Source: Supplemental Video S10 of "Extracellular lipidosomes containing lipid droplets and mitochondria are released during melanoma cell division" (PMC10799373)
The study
The authors use electron microscopy, fluorescence staining and live imaging of FEMX-I cells, a human line from a lymph node metastasis of melanoma. They study lipid droplets, mitochondria and vesicle release, and test the role of CD133 (prominin-1), a cholesterol-binding membrane protein used as a stem and cancer stem cell marker.

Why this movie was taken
Lipid droplets had been examined in fixed CD133-deficient cells, and live imaging was used to check that the pattern was not a fixation artifact. The cells are FEMX-I clone –/5, which lack CD133, grown on fibronectin-coated glass and stained with LipidSpot 610, a neutral lipid dye that marks lipid droplets (red), over phase contrast (grey). Single panel, widefield microscope, 37 °C. The printed clock, in minutes, runs from 0 to 410; 42 frames imply about 10 min per frame (the methods state images every 2–5 min). Scale bar 10 µm. No wild-type cell is shown alongside.

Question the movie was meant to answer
Where in living CD133-deficient cells are the lipid droplets, and does their distribution change over time?

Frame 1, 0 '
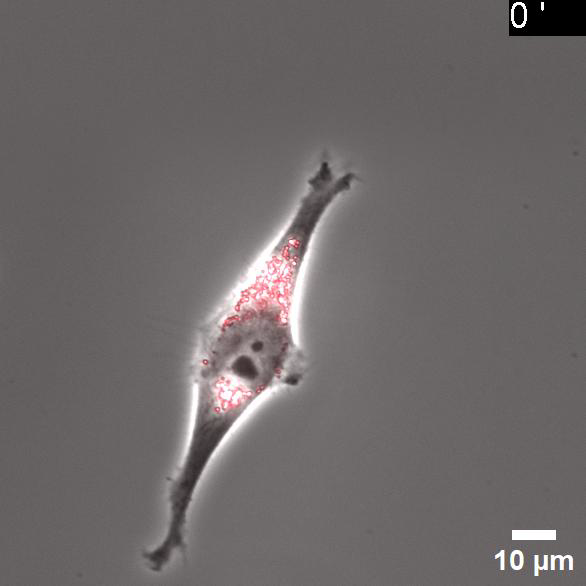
This melanoma cell stores surplus fatty acids and cholesterol as triglycerides and sterol esters in lipid droplets, which bud from the endoplasmic reticulum under a phospholipid monolayer. In other cells, droplets release fatty acids to mitochondria or membrane synthesis, and dynein and kinesin carry them along microtubules, so their position reflects motor balance, tethering and the space available. CD133 binds cholesterol in plasma membrane protrusions; this clone lacks it, and the movie tests whether the droplet pattern seen in fixed cells also exists, and persists, in a living one. Without a wild-type cell alongside, it cannot show that losing CD133 causes that pattern.

At the start the cell is spread and bipolar, about 100 µm from tip to tip, with two long processes ending in small, ragged adhesive tips on fibronectin and a short protrusion beside the nucleus. The nucleus is intact with prominent nucleoli, so the cell is in interphase. LipidSpot marks a droplet-rich cytoplasm split unequally by the nucleus: a large cluster fills the base of one process, a smaller one caps the opposite side, and a few droplets line the nuclear flanks. The distal processes hold almost none, suggesting the droplets are retained near the cell centre, probably by minus-end transport or organelle crowding.

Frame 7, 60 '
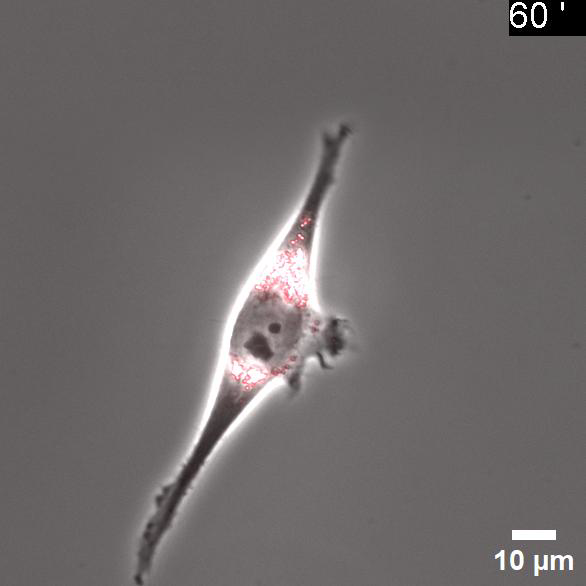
The cell remodels its outline while its lipid droplets largely keep their arrangement, with a large cluster at one nuclear pole and a smaller cap at the other. Both processes extend, stretching the cell from about 100 to nearly 115 µm, and the body narrows around the nucleus, probably under actomyosin tension between the adhesive ends. Short protrusions on both flanks appear and withdraw, leaving a smooth outline by 30 min. From 50 min one flank protrudes again, and by 60 min it forms a broad, ruffled protrusion, presumably driven by actin assembly. The nucleus, after less than 2 µm of net movement by 40 min, shifts about 5 µm toward that flank by 60 min and both clusters go with it, as expected if the new protrusion pulls on the body.

A few droplets now sit in the neck of this protrusion, and others form a loose file at the base of the nearby process. Droplets are therefore not rigidly locked in place, although carriage by motors cannot be distinguished from cytoplasmic flow at 10 min sampling. The distal processes stay nearly empty despite lengthening, which supports retention near the nucleus. The droplet clusters look more compact, but narrowing of the cell, and the stronger phase glow of its thicker body hiding the dye, could explain this without any change in lipid content.

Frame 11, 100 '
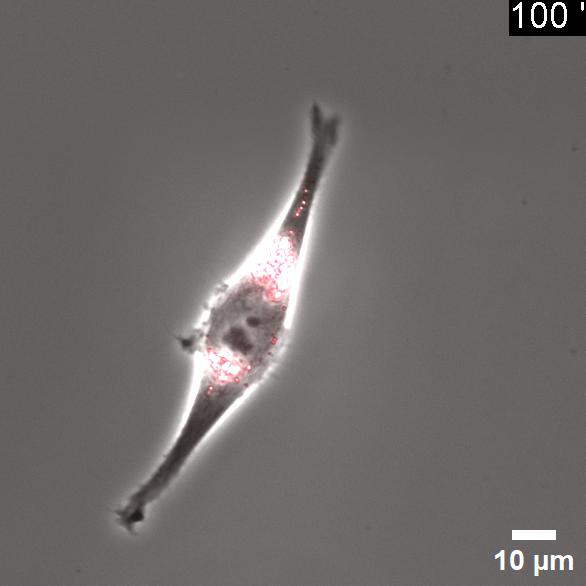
The cell shifts its adhesive balance while both droplet clusters stay beside the nucleus. The process beyond the smaller cluster retracts by about 20 µm between 60 and 80 min, probably as its adhesions release and actomyosin pulls it in, then partly re-extends with a spiky new tip. The opposite process had already lengthened by 70 min. The broad flank protrusion flattens, then shrinks to a fringe, as new spikes and ruffles appear on the other flank from 90 min. The body follows this change of side: the nucleus moves about 4 µm toward the first protrusion by 80 min, then about 8 µm back toward the newly ruffling flank by 100 min. Lateral pull therefore appears to reverse along with protrusion, suggesting the cell is probing the fibronectin without yet committing to a direction.

As the flank protrusion flattens, the droplets in its neck disappear from it, leaving a few against the nuclear edge. In the process beside the larger cluster, droplets reach almost 30 µm from the nucleus at 70 min, but by 100 min only a short file remains, nearer the nucleus and separated from the cluster. Droplets therefore enter this process without accumulating there. The retracting process stays nearly empty even as it widens at 90 min, so lack of space alone is an unlikely explanation; tethering or minus-end transport fits better.

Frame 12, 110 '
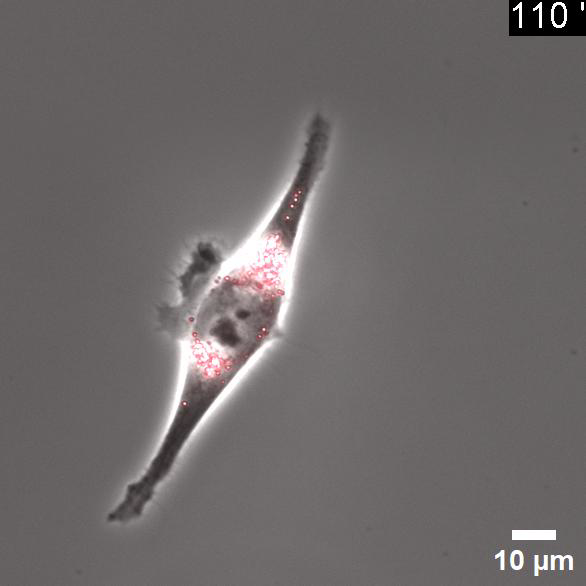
The cell now commits more strongly to one side: the spikes and ruffles on the flank grow into a broad, thin lamella reaching about 10 µm beyond the body. Its thick, ruffled margin bristling with fine spikes is consistent with branched actin and filopodial bundles. The opposite flank's fringe collapses to a small point, while the forked tip of the process beyond the larger cluster narrows and draws back slightly.

The nucleus shifts about 3 µm toward the lamella, and both droplet clusters shift with it, keeping their places at its two poles. This shared movement suggests that the clusters are mechanically coupled to the nuclear region, probably through cytoskeleton and packed organelles, although bulk displacement of the body would look the same. A few droplets lie along the nuclear edge at the lamella's base, but the lamella itself is nearly free of them. The short file in the process beside the larger cluster persists, and one droplet now sits several micrometres into the opposite process, so individual droplets still leave the clusters' vicinity.

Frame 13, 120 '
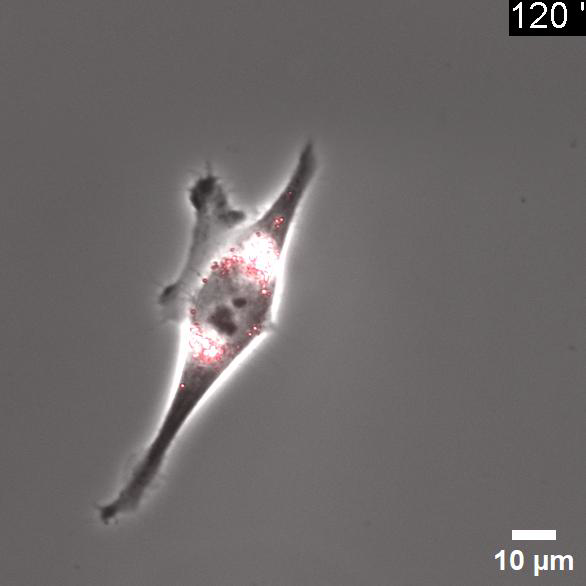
The cell turns its flank lamella into a new, third protrusion as it loosens its hold at the end beyond the larger droplet cluster. The lamella's leading lobe advances about 15 µm in 10 min, probably by actin assembly at its dense, spiky tips, with thin sheet stretched behind it. The older process on that side withdraws by about 7 µm, while the opposite tip holds and extends slightly. The nucleus moves less than 2 µm toward the larger cluster, so protrusion runs well ahead of body movement, as expected if the lamella has only begun to exert traction.

Both droplet clusters keep their places at the nuclear poles, and the lone droplet in the opposite process keeps nearly the same distance from the nucleus, consistent with bulk displacement or mechanical coupling. The file in the shortening process is now mostly a small group nearer the cell body. More droplets appear along the nuclear edge facing the lamella, suggesting the larger cluster is spreading there, although thinning of the adjacent cell margin, with less phase halo, may also unmask them. The lamella beyond remains nearly empty, so rapid protrusion does not carry many droplets with it.

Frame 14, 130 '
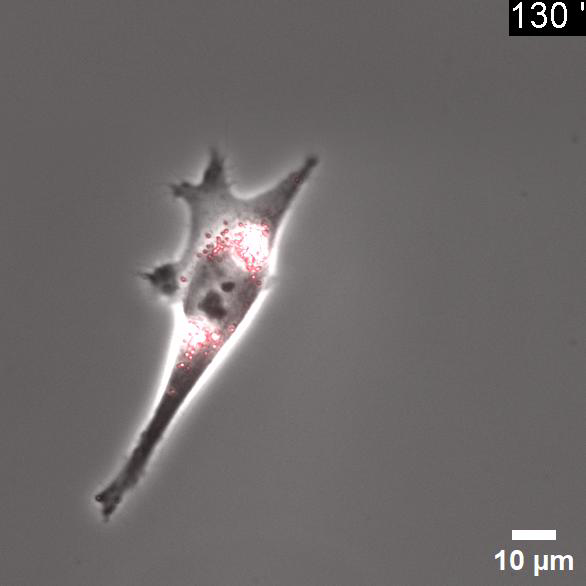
The cell consolidates its new front by pulling its body toward it. The lamella splits into two spiky lobes a few micrometres further out, with smooth concave edges between them, as expected when contractile actin spans separate adhesions. A continuous sheet now joins the upper lobe to the neighbouring process, whose tip withdraws by about 5 µm, while the long opposite process stays anchored and is becoming a tail.

The nucleus moves about 3.5 µm toward this front, twice as far as in the previous 10 min. The larger droplet cluster keeps pace, but the smaller one lags by roughly 1 µm and loosens into the tail, so coupling to the nucleus is not rigid. Facing the lamella, droplets now stand apart several micrometres beyond the nuclear edge, making real spreading likelier than unmasking alone, although thinning still helps resolve them. The small group in the shortening process is no longer separate, probably overtaken by the advancing cluster. The outer lobes remain nearly droplet-free.

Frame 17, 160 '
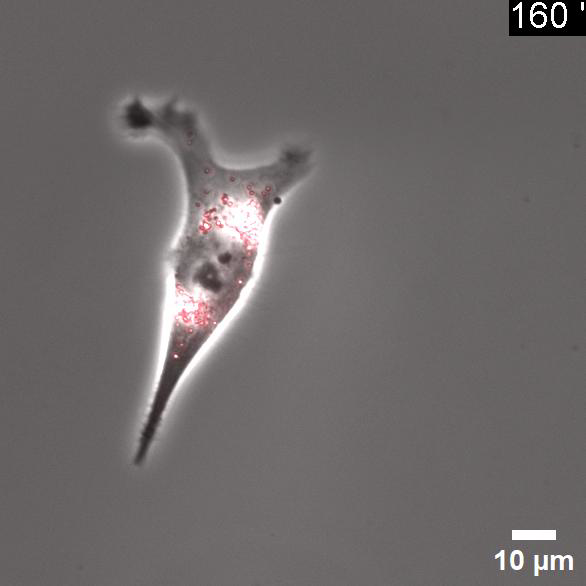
The cell completes a step of migration: it extends one front arm and pulls in its rear. The outer lamella lobe advances some 14 µm by 140 min and about 20 µm by 150 min, bending sideways as it goes, presumably by actin assembly. It then slows, ending in a dense, rounded tip, perhaps loosening from the fibronectin, although blur suggests focus also shifts. The lobe beside the nucleus collapses, so protrusion narrows to one arm plus the older process, whose tip holds and broadens. The tail shortens by about 15 µm, fastest before 140 min, probably as rear adhesions release under actomyosin tension.

The nucleus advances nearly 8 µm, pausing slightly between 140 and 150 min, and both droplet clusters follow at its poles; the smaller one keeps its slightly stretched offset. More droplets scatter ahead of the larger cluster, and by 160 min a pair lies in the front arm, about 25 µm from the nucleus. Exclusion from the new front was therefore partly a delay, and droplets follow protrusion later by motors or flow, while most stay perinuclear.

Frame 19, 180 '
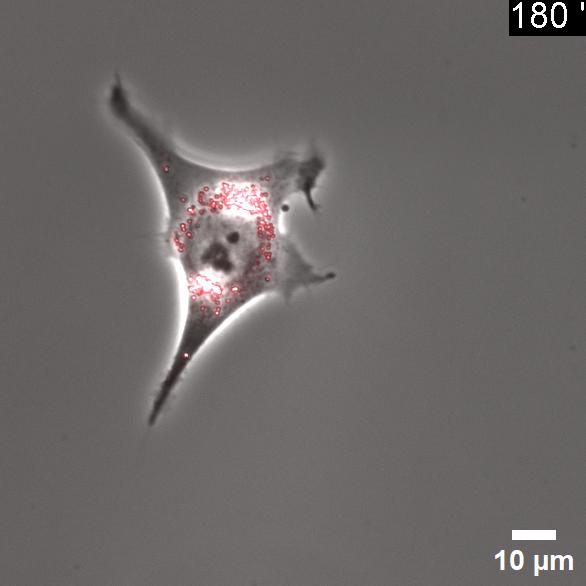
The cell reopens the competition between protrusions, and its droplets spread around the nucleus without following any one front. A new flank lamella with a thick, spiky margin reaches more than 10 µm beyond the body by 170 min, then thins to a wedge ending in one spike by 180 min; whether adhesion holds that spike cannot be seen. The front arm narrows and its tip reaches out about 8 µm by 170 min before swinging sideways, so it is still exploring, while the older process renews its ruffled tip. The tail retracts a further 9 to 10 µm as the nucleus advances about 5 µm.

The body flattens, and droplets extend from the larger cluster along both nuclear flanks, nearly joining the two caps. One flank was visibly empty and free of halo at 160 min, so this is real redistribution. Droplets in the front arm now lie nearer the nucleus, and the single one seen in the flank lamella at 170 min is gone, so entry remains transient. A lone tail droplet shifts only 2 to 3 µm sideways relative to the glass while the nucleus moves away, so coupling is local.

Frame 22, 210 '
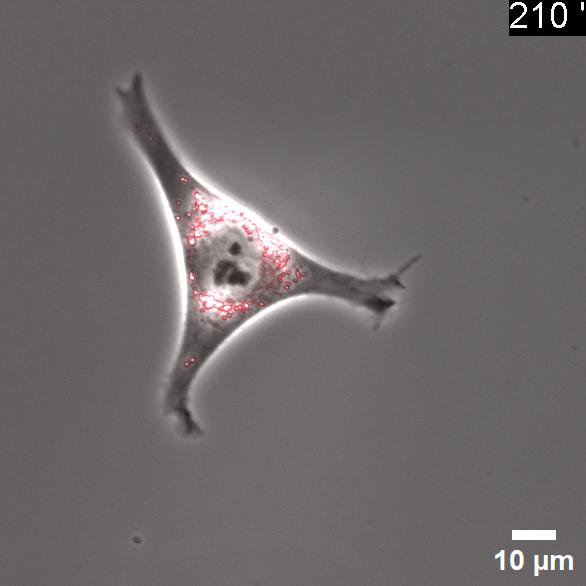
The cell settles its contest between protrusions by turning the flank wedge into a third arm, leaving a tripolar shape. The wedge extends roughly 15 µm by 200 min and then forks at a dense, spiky tip, as expected if it has gained lasting adhesion. The older process collapses by 190 min, and the edge left behind is pulled smooth, probably by contractile actin spanning the remaining adhesive ends. The front arm and tail dip inward, then re-extend with broader, ragged tips. The tail thus stops behaving as a rear, and the nucleus reverses, moving back by about 4 µm after 190 min.

Droplets follow this geometry. The larger cluster divides towards the bases of the front arm and new arm, while the smaller cluster thins along the nuclear edge and one flank loses most of its droplets. A few droplets wander into the front arm and tail, but the new arm's shaft stays empty, so perinuclear retention persists despite rearrangement. Halo from the taut edge saturates parts of the clusters and hides dye there, so their apparent density is unreliable.

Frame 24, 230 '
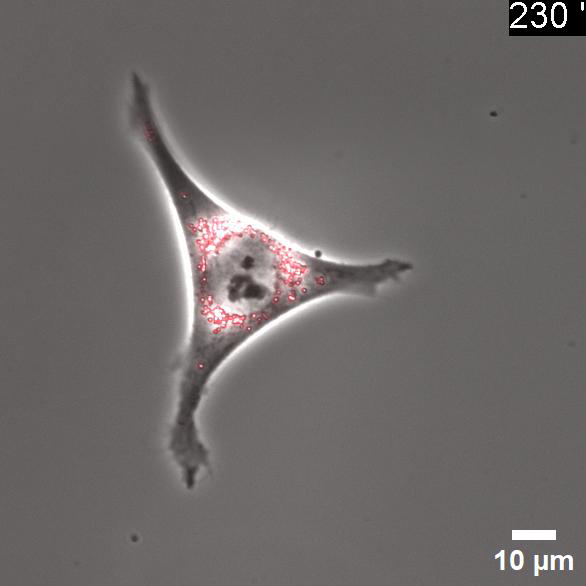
The cell shifts its traction away from the former front arm and back toward the tail, which becomes its most active protrusion. The tail lengthens by about 5 µm as a thin stalk by 220 min, while a small ruffle appears on its shaft, then advances another 8 µm or so and spreads into a ragged lamella, consistent with renewed actin assembly. The new arm loses its fork and keeps one branch, and the front arm's tip narrows but holds. The nucleus moves steadily about 5.5 µm toward the side between new arm and tail, as the balance of pull would predict.

Both droplet clusters follow, and droplets refill the sparse flank, forming a nearly complete perinuclear ring. A droplet reaches the new arm's shaft at 220 min but is gone from there by 230 min, so entry stays transient. By contrast, a faint, probably out-of-focus group persists far out in the front arm, showing that retention near the nucleus is not absolute.

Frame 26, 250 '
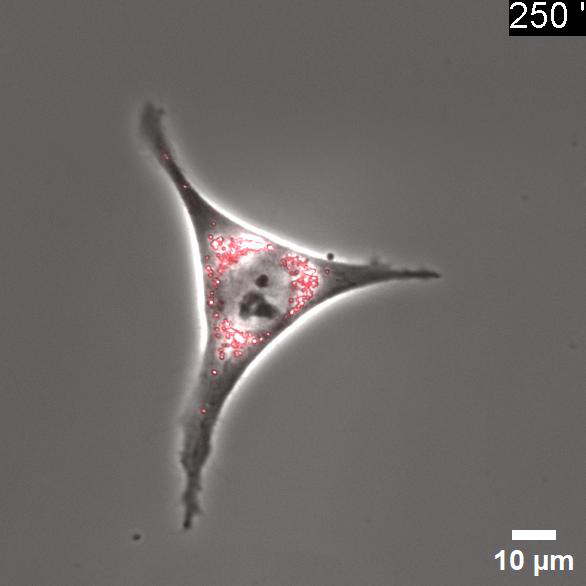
The cell pulls itself away from the former front arm and toward the tail. The tail gains little until 240 min, then extends about 8 µm by 250 min, with a ragged tip consistent with renewed actin assembly. The former front arm narrows and withdraws about 7 µm, faster in the second half, as expected if contraction now outweighs its grip on the fibronectin. The new arm reaches nearly 10 µm further by 240 min but then recoils about 3 µm and thins to a spike. The nucleus moves about 4 µm toward the side between new arm and tail.

The droplet ring was short-lived: it divides into three caps facing the arm bases, joined by a sparse file along one flank, probably as taut edges squeeze cytoplasm into the corners. The distal group in the former front arm comes back with its retracting tip, suggesting passive carriage. In the tail, one droplet lies about 8 µm farther out by 250 min, outpacing the nucleus, so motors or flow must contribute if it is the same droplet.

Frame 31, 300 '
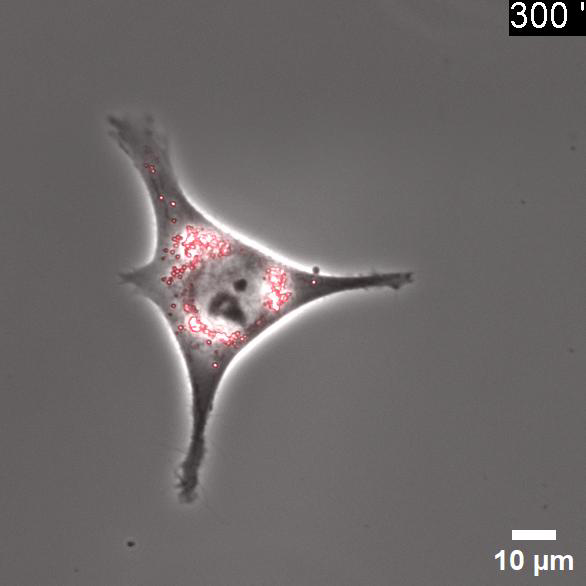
The cell swings its protrusive activity back to the flank between the former front arm and the tail. A spike there at 280 min grows almost 18 µm by 290 min into a fourth, ruffled protrusion, then thins and draws back, probably because adhesion is weak. The former front arm stops withdrawing after 270 min, re-extends sideways and fans into a ragged lamella, presumably by renewed actin assembly. The new arm extends about 8 µm by 270 min and recoils about 10 µm by 280 min, while the tail withdraws about 5 µm between 280 and 290 min. From 280 min the nucleus moves about 5 µm toward the active flank.

The three droplet caps travel with it, and droplets gather at the flank protrusion's base without visibly entering it. Several occupy the re-extending arm. In the new arm a single droplet appears far along the shaft at 270 min and lies about 8 µm nearer the nucleus at 280 min, much as the tip recoils, so passive carriage could explain that step. It moves inward a further 6 µm after 290 min while the tip holds. The nucleus itself moves about 3.5 µm the same way, so only the excess of some 2 to 3 µm points to inward transport or flow, if it is the same droplet.

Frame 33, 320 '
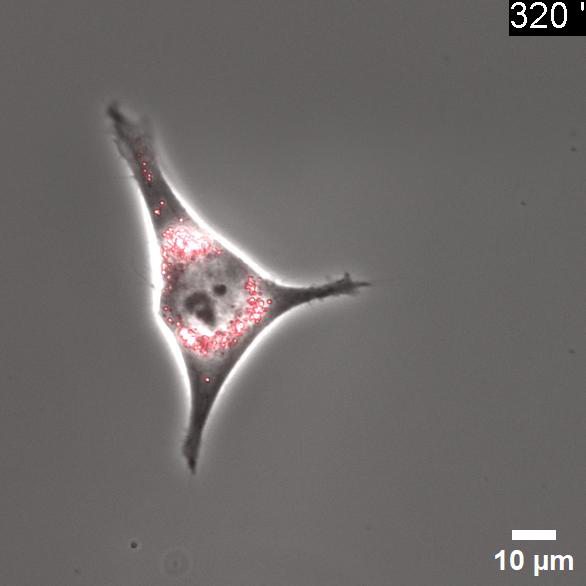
The cell abandons its flank protrusion and draws in two of its three arms, rounding up slightly around a thicker body. The flank protrusion collapses into a taut edge by 310 min, supporting weak adhesion. The new arm withdraws by about 10 µm and the tail by about 6 to 7 µm, both steadily, presumably under actomyosin tension, while the former front arm holds and extends about 3 µm. The nucleus moves about 6 µm toward the collapsed flank, fastest before 310 min, as expected if the retracting new arm stops counterbalancing the other two.

The droplet caps facing the tail and new arm join into a crescent against the nucleus, and the new arm's lone droplet moves inward to its edge, leaving that shaft empty. In the tail, a droplet moves out about 7 µm while the tip retracts, then returns nearly 4 µm. If it is one droplet, retraction alone cannot carry it out; motors or local flow must contribute. Several droplets persist far along the former front arm, so residence in a process is not always brief.

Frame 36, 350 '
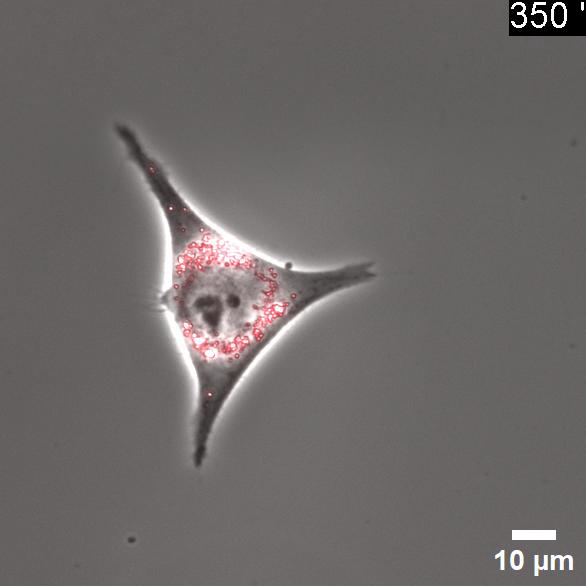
The cell's body rebounds from the collapsed flank and then rests while its arms keep changing. The former front arm loses its ragged fan and withdraws about 6 µm, the tail throws out a ruffled pad about 5 µm further by 330 min that collapses and retracts, and the new arm holds, thickens and gains a blunt, spiky tip. The nucleus moves about 3 µm toward the side between tail and new arm by 330 min, as expected while the tail is protruding and the new arm has stopped giving way, then stays nearly still relative to the glass. A small spiky protrusion reappears on the flank at 350 min.

The droplet crescent and former-front-arm cap spread into a nearly closed ring, sparse beside the flank. This spreading continues while the nucleus rests, so nuclear movement alone does not drive it. The former front arm keeps only a few droplets, so its long residence is ending, probably by inward movement. The tail's lone droplet travels about 13 µm out by 330 min, then about 8 µm back. If it is the same droplet, it far outpaces the tip, supporting motors or local flow over passive carriage.

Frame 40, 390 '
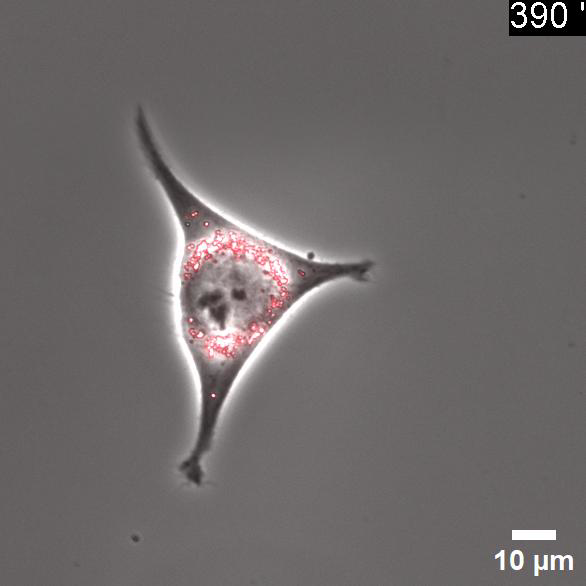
The cell pauses its body movement and lets its three arms test the glass, while most droplets stay beside the nucleus. The former front arm, which had been withdrawing, lengthens and thins, its tip shifting about 6 µm. It forms a dense, hooked end by 380 min, then a bare taper, suggesting a brief burst of actin assembly with little lasting adhesion. The tail extends about 3 µm, recoils by 370 min and re-extends into a ragged pad, the new arm's tip holds, and the flank spike withdraws. The nucleus shifts only about 2 µm, as expected if the arms' pulls nearly balance.

Droplets form a ring that is more lasting than the earlier one, although it stays sparse along the flank and is thinning near the tail by 390 min. The former front arm's outermost droplet apparently moves inward more than 10 µm, fastest after 370 min, leaving the shaft empty. If it is one droplet, the arm's lengthening rules out carriage by a retracting tip and favours minus-end transport or inward flow. A droplet in the new arm also moves back after 380 min, supporting perinuclear retention.

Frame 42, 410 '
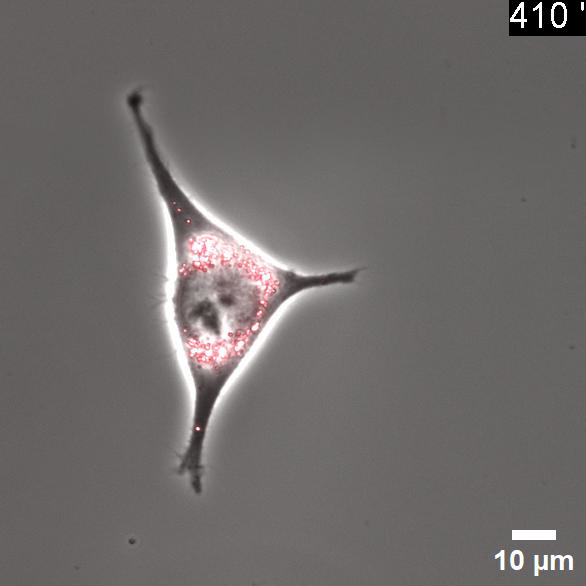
The cell ends the movie still tripolar, easing its pull on the new arm and shifting its body toward the flank. The nucleus drifts about 2 µm that way, beginning before 400 min while the new arm still holds; the arm then thins and withdraws about 4 µm by 410 min, so its loss of traction cannot have started the shift, though it may sustain it. The former front arm extends about 3 µm and regains a dense, spiky tip, so its bare taper was not lasting failure. A flank point seen at 400 min collapses by 410 min and may have supplied part of the early pull.

The droplets form a crescent that stays open toward the flank, as it already was at 390 min, and is denser again near the tail, as the body narrows and probably thickens. The tail droplet moves inward about 3 µm, then outward about 10 µm while the tip barely advances. If it is one droplet, motors or local flow must contribute.

Over 410 min, this living CD133-deficient cell keeps most droplets perinuclear while rearranging them with shape, so fixation alone cannot explain the pattern. CD133's role remains untested here.

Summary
The cell keeps neutral lipids in droplets held mostly beside the nucleus, while actin-driven protrusion, adhesion and probably actomyosin contraction reshape the body around them. At 0 min the cell is bipolar, with a large droplet cluster at one nuclear pole and a smaller one at the other. Its nucleus shifts toward one flank protrusion by 80 min and back as the other flank ruffles by 100 min. The cell extends a lamella there from 110 to 120 min, advances its nucleus toward this front and shortens its tail by 160 min. Competition between protrusions leaves it tripolar by 210 min. Later the arms extend and recoil without a lasting front, and short-lived protrusions appear at the flank (around 290, 350 and 400 min).

The droplet clusters travel with the nucleus but divide, spread and rejoin: along both flanks at 180 min, a near ring at 230 min, three caps from 250 to 300 min, a ring again around 360 min and a crescent at 410 min. Single droplets enter the arms and often return. This fits retention by minus-end transport, tethering or crowding, although none was tested. The nucleus stays intact, so no division occurs.

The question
In this living CD133-deficient cell, most lipid droplets lie in the perinuclear cytoplasm throughout: the median dye-marked area stays 10 to 13 µm from the nuclear midpoint, while its distribution changes within that zone. Two unequal polar clusters (0 and 120 min) become groups near the arm bases (210 and 300 min) and finally a crescent (410 min). The arms hold few droplets, with at most 13% of the visible dye beyond 25 µm, though some reach far along them (210 and 300 min).

The movie answers clearly for this one cell: perinuclear clustering exists without fixation. Other movies from the same paper help place it. A second movie of the clone (S11) again shows droplets capping the nucleus, with 6% or less of the dye beyond 25 µm in a cell sampled three times. Wild-type FEMX-I cells on fibronectin (S1, S2, S6) often pack droplets near the ends of their processes, with 35% to all of the dye beyond 25 µm in two cells sampled three times each. The clone therefore probably differs from its parent in living cells too. That does not prove CD133 loss is the cause, because the cells sampled are few, imaging and shape differ, and no CD133 re-expression is shown. Widefield imaging leaves depth and crowded droplets unresolved, and bright phase halo hides some dye, so droplet amount cannot be followed.

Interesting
First, a lone tail droplet apparently moves about 13 µm outward by 330 min, then about 8 µm back by 350 min, outpacing the tip. In COS1 cells, droplets move both ways along microtubules that point plus end outward (PMC4976208), so bidirectional motors could do this; local flow could too. I am fairly sure of the displacement if it is one droplet, less sure of the cause. Imaging every few seconds with labelled microtubules, with and without nocodazole or dynein inhibition, would test it.

Second, droplet caps face the arm bases (250 to 300 min), so cell shape may set where droplets gather. The association is moderately convincing. Confining clone and wild-type cells on triangular or bar-shaped fibronectin patterns, and labelling microtubules and endoplasmic reticulum, would separate geometry from transport and from the loss of CD133.

Third, a small phase-dark body without visible LipidSpot first appears at the cell edge at 150 min and rides with that edge for over 15 µm until about 400 min, so it is attached to the cell. Similar dark specks drift past or settle on the glass at the same period, so adherent debris is likeliest, with a vesicle or bleb less likely. Membrane labelling with faster confocal imaging would decide.

